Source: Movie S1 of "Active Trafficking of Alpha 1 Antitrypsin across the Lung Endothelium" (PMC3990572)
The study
The authors give purified human A1AT, a blood-borne protease inhibitor made by the liver, to cultured lung endothelial and epithelial cells and to mice, and follow where it goes after uptake.

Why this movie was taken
It follows A1AT inside live cultured primary rat lung microvascular endothelial cells. Green is Alexa Fluor 488-labelled human A1AT (100 µg/mL), washed out before filming. Red is a vital organelle dye: by the text, Movie S1 uses Bodipy TR C5-ceramide (Golgi). A companion movie uses Lysotracker Red (lysosomes); the frames carry no label, so a swap of the two files cannot be excluded. Single merged panel, 100x objective; the Methods say spinning disk confocal, the figure legend two-photon. The Methods give one image every 3 min for 2 h, the related figure legend a 10 min time-lapse; this file has 5 frames with no clock or scale bar.

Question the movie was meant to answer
Where is the green A1AT relative to the red-labelled organelles, and does this change over time?

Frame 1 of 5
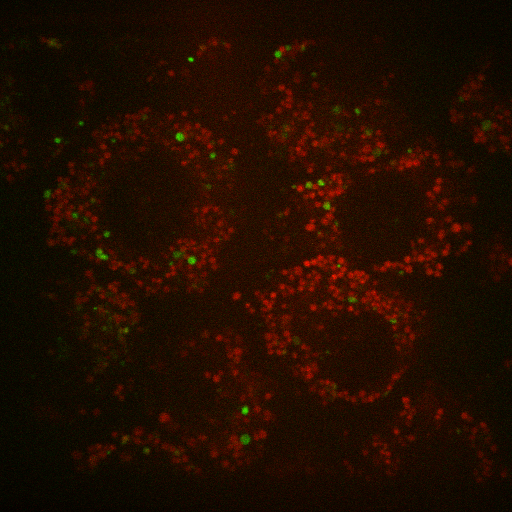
Lung microvascular endothelial cells form the barrier between blood and airspace, and liver-made A1AT must cross it to restrain neutrophil elastase in the alveoli. Earlier work indicates that these cells internalise A1AT largely by clathrin-mediated endocytosis. From early endosomes, cargo can recycle, cross the cell in transport carriers, reach the Golgi, or go to lysosomes for degradation. With free A1AT washed out, the movie follows the protein already taken up and asks which compartment it meets.

At the start, the A1AT sits in scattered, discrete puncta of unequal size and brightness, probably endosomes or later carriers holding different loads. They lie among the dye-labelled organelles around unstained nuclei, with a few farther out. Most A1AT puncta are distinct from their dye-labelled neighbours: only about one in ten falls on a dyed vesicle, no more than chance in such crowded cytoplasm. Several beside the nucleus of one central cell show weak mixed signal, which could mean shared compartments or vesicles closer together than the optics resolve.

The dye marks hundreds of separate round vesicles ringing the nuclei, with no compact juxtanuclear Golgi and no stained nuclear envelope. BODIPY-ceramide is normally a selective Golgi stain (PMC1087894), so the pattern looks more like acidic late endosomes and lysosomes. In the companion movie the dye fills the cytoplasm with a diffuse membrane haze and outlines the nuclei, as a ceramide lipid probe can. Swapped files are therefore likely, though without a label I cannot prove it; a dispersed Golgi remains possible.

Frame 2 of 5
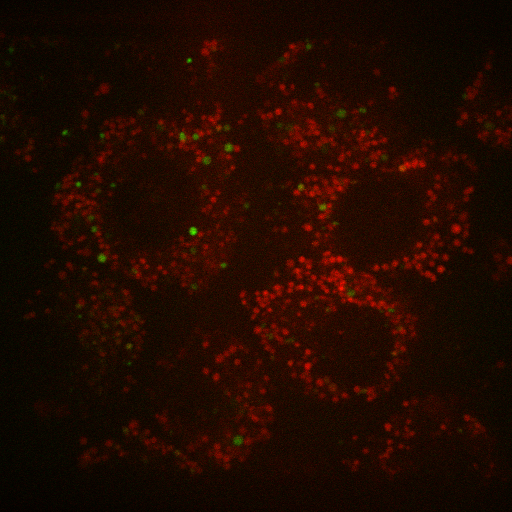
The endothelial cells are actively rearranging both vesicle populations while nuclei and overall layout stay put, so this is traffic inside the cells, probably motor-driven along microtubules, rather than whole-cell movement. In the large cell with the most A1AT, the bright puncta around the nucleus have a new arrangement, whereas one carrier near a neighbouring cell's edge has barely shifted. The frames are too far apart to match most puncta one to one.

A1AT has not visibly accumulated in the dyed organelles. Most puncta still sit beside them, and the mixed signal on the near side of the central nucleus persists in only a couple of spots. Across that nucleus, a fainter A1AT punctum now coincides closely with a strongly dyed vesicle, the clearest candidate so far for a shared compartment. One of two bright puncta in the lowest cell is gone while the other remains about as bright relative to background; fusion with another compartment, release, or movement out of the focal plane could explain the loss, and bleaching alone would not spare its neighbour. Each frame is scaled to its own brightest spot, so a general dimming of A1AT cannot be read as loss.

The dyed vesicles shift separately yet keep their perinuclear clustering, which again fits endolysosomes better than a Golgi ribbon, without settling it.

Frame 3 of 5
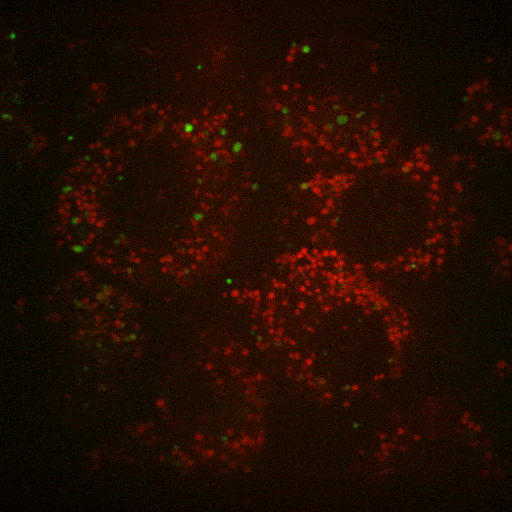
The endothelial cells keep A1AT moving in discrete carriers without delivering it in bulk to the dyed organelles. In the A1AT-rich cell, a group of bright puncta beside the nucleus keeps roughly its arrangement with short shifts, so a few can now be tentatively matched. Such confined movement would suit endosomes that are tethered or pausing between motor-driven runs.

One compact A1AT punctum now lies in the dye-poor zone between this cell and its lower neighbour, probably in thin peripheral cytoplasm. It may be the bright punctum that sat a short way off at the A1AT-rich cell's edge in the previous frame. It could be a recycling or transcytotic carrier, but no fusion or release is visible.

Of the two mixed puncta on the near side of the central nucleus, one remains and the other is no longer seen; the mixed punctum across that nucleus also stays. Their persistence supports shared or tethered compartments over chance overlap, without proving it. The dyed vesicles regroup, crowding above the lower-right nucleus and thinning below it; a slight focus change could contribute, and would also weaken brightness comparisons. They remain separate and round, still more like endolysosomes than Golgi ribbon.

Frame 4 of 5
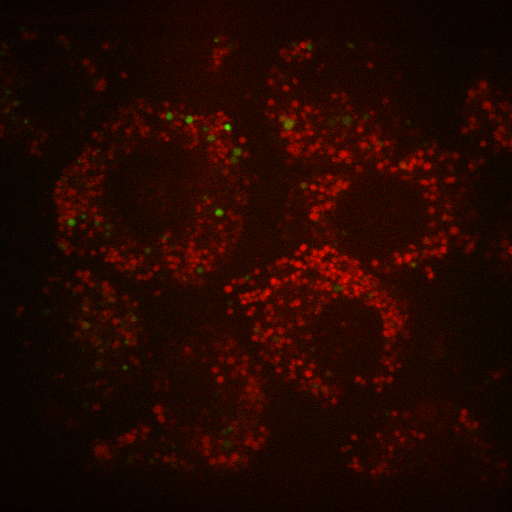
The endothelial cells still hold their A1AT in discrete carriers in this plane, with about as many puncta as before. The signal looks dimmer overall mainly because the frame is scaled to its brightest spot; relative to background, the brightest carriers in the A1AT-rich cell now stand out more, so no net loss can be read here. In that cell, four bright puncta lie beside and above the nucleus and two of the earlier group have barely shifted. On its far side one bright punctum remains with smaller ones, in a new arrangement.

The compact carrier has left its place in the dye-poor zone. A fainter compact punctum at the lower-right cell's upper edge may be the same carrier after a short run, but the match is tentative. Another, just outside the central cell's dyed vesicles, has hardly moved. Release is not visible.

Bulk transfer into the dyed organelles is not seen either. The mixed punctum by the central nucleus persists, somewhat dimmer, and the faint one across that nucleus also stays. In the cell above, one large punctum now carries mixed signal among dyed vesicles with a small mixed body beside it, perhaps from limited fusion or close apposition. The dyed vesicles look slightly fuller, stay round and perinuclear, and still suit endolysosomes best.

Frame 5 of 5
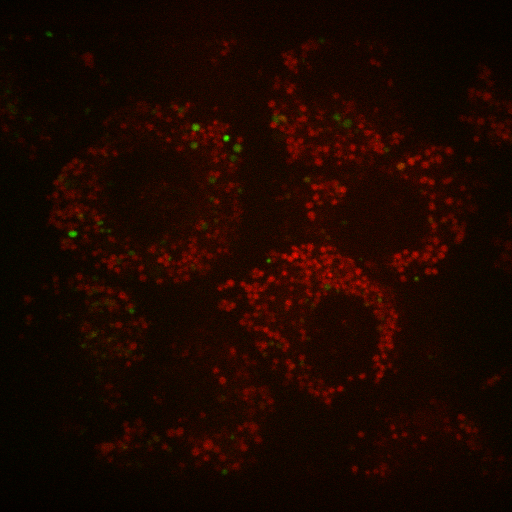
The endothelial cells still keep most A1AT in carriers separate from the dyed organelles, and those carriers keep moving. In the A1AT-rich cell, three of the bright puncta beside the nucleus can be matched after only short shifts, again suggesting tethered or pausing endosomes. A fourth and a bright punctum closer to the nucleus are no longer seen, whereas the far side holds one of the brightest carriers. A compact A1AT punctum lies farther along the lower-right cell's upper edge, perhaps the carrier followed there since frame 3. The one outside the central cell's dyed vesicles has been near that spot since frame 3 and shifts only slightly. Either could be recycling or transcytotic, but neither fusion nor release is visible.

In the cell above, the large mixed spot gives way to two touching A1AT bodies, one without dye and one overlapping a dyed vesicle, so the frame does not separate apposition from limited sharing. Mixed puncta persist on both sides of the central nucleus. Overall, about one A1AT punctum in six now falls on a dyed vesicle, against roughly one in twelve by chance, with no steady rise since frame 2. If the dye marks lysosomes, as the round, scattered vesicles favour, most visible A1AT has not reached them; if Golgi, bulk passage through it is not evident.

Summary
Lung microvascular endothelial cells take up A1AT, which earlier work links largely to clathrin-mediated endocytosis, and can then recycle it, carry it across the cell or send it to lysosomes. This file has no clock. At the Methods' 3 min interval, five frames span about 12 min, close to the legend's 10 min, but I cannot confirm this.

In frame 1, A1AT already sits in discrete puncta, mostly beside the dyed vesicles ringing the nuclei. From frame 2 onward both populations rearrange while the nuclei stay nearly in place, indicating traffic inside the cells, probably motor-driven. One A1AT group in the A1AT-rich cell makes only short shifts, suggesting tethering or pausing. A compact carrier between that cell and the lower-right cell may move along the latter's edge in frames 3–5. The number of A1AT puncta in the plane stays about constant; the apparent dimming comes largely from scaling each frame to its brightest spot. Locally, the central and lowest cells lose their brightest puncta by frame 3, through release, fusion, degradation or focal drift; none was seen directly.

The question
The movie answers partly. In all five frames, most A1AT puncta are separate from the dyed organelles, often next to them. About 10% fall on a dyed vesicle in frame 1, no more than chance, and 13–17% in frames 2–5 against about 8% by chance, with no steady rise. Mixed puncta on both sides of the central nucleus persist in frames 2–5, so limited sharing is possible. In the companion movie about half of the A1AT puncta lie on dyed bodies against 5% by chance, so extensive overlap would have been detectable here.

The dye is probably the lysosomal one. Its round, scattered vesicles suit endolysosomes, whereas the companion's dye gives a diffuse membrane haze that outlines the nuclei, more like ceramide; the files may therefore be swapped, though no label proves it. Bulk delivery to the vesicles in this movie is not seen, whichever they are. Merged single-plane images, wide intervals and the short series prevent firm conclusions about fusion or fate.

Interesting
Neighbouring cells differ in A1AT load: one keeps many bright puncta, while the lower-right cell, rich in dyed vesicles, shows few and faint ones. Uptake or clearance may vary between cells. I am moderately confident of the difference within this plane. Z-stacks across many cells, with pulse-chase and clathrin inhibition, would test it.

A1AT occupies both compact bright puncta and larger dim ones. A dim one in the cell above the central nucleus seems to stay nearby throughout and carries no detectable dye. It could be a slower, late or diluted compartment; confidence is low to moderate, since defocus also enlarges and dims puncta. Faster volumetric tracking with Rab5, Rab7 and Rab11 markers would help.

Dyed vesicles stay crowded on the side of the lower-right nucleus facing the central cell, about two to one in frames 3–5. They may gather near the microtubule-organising centre, toward which dynein carries lysosomes in other cells (PMC9452499). I am fairly sure of the asymmetry, but the cause is a guess. Centrosome labelling and nocodazole would test it.

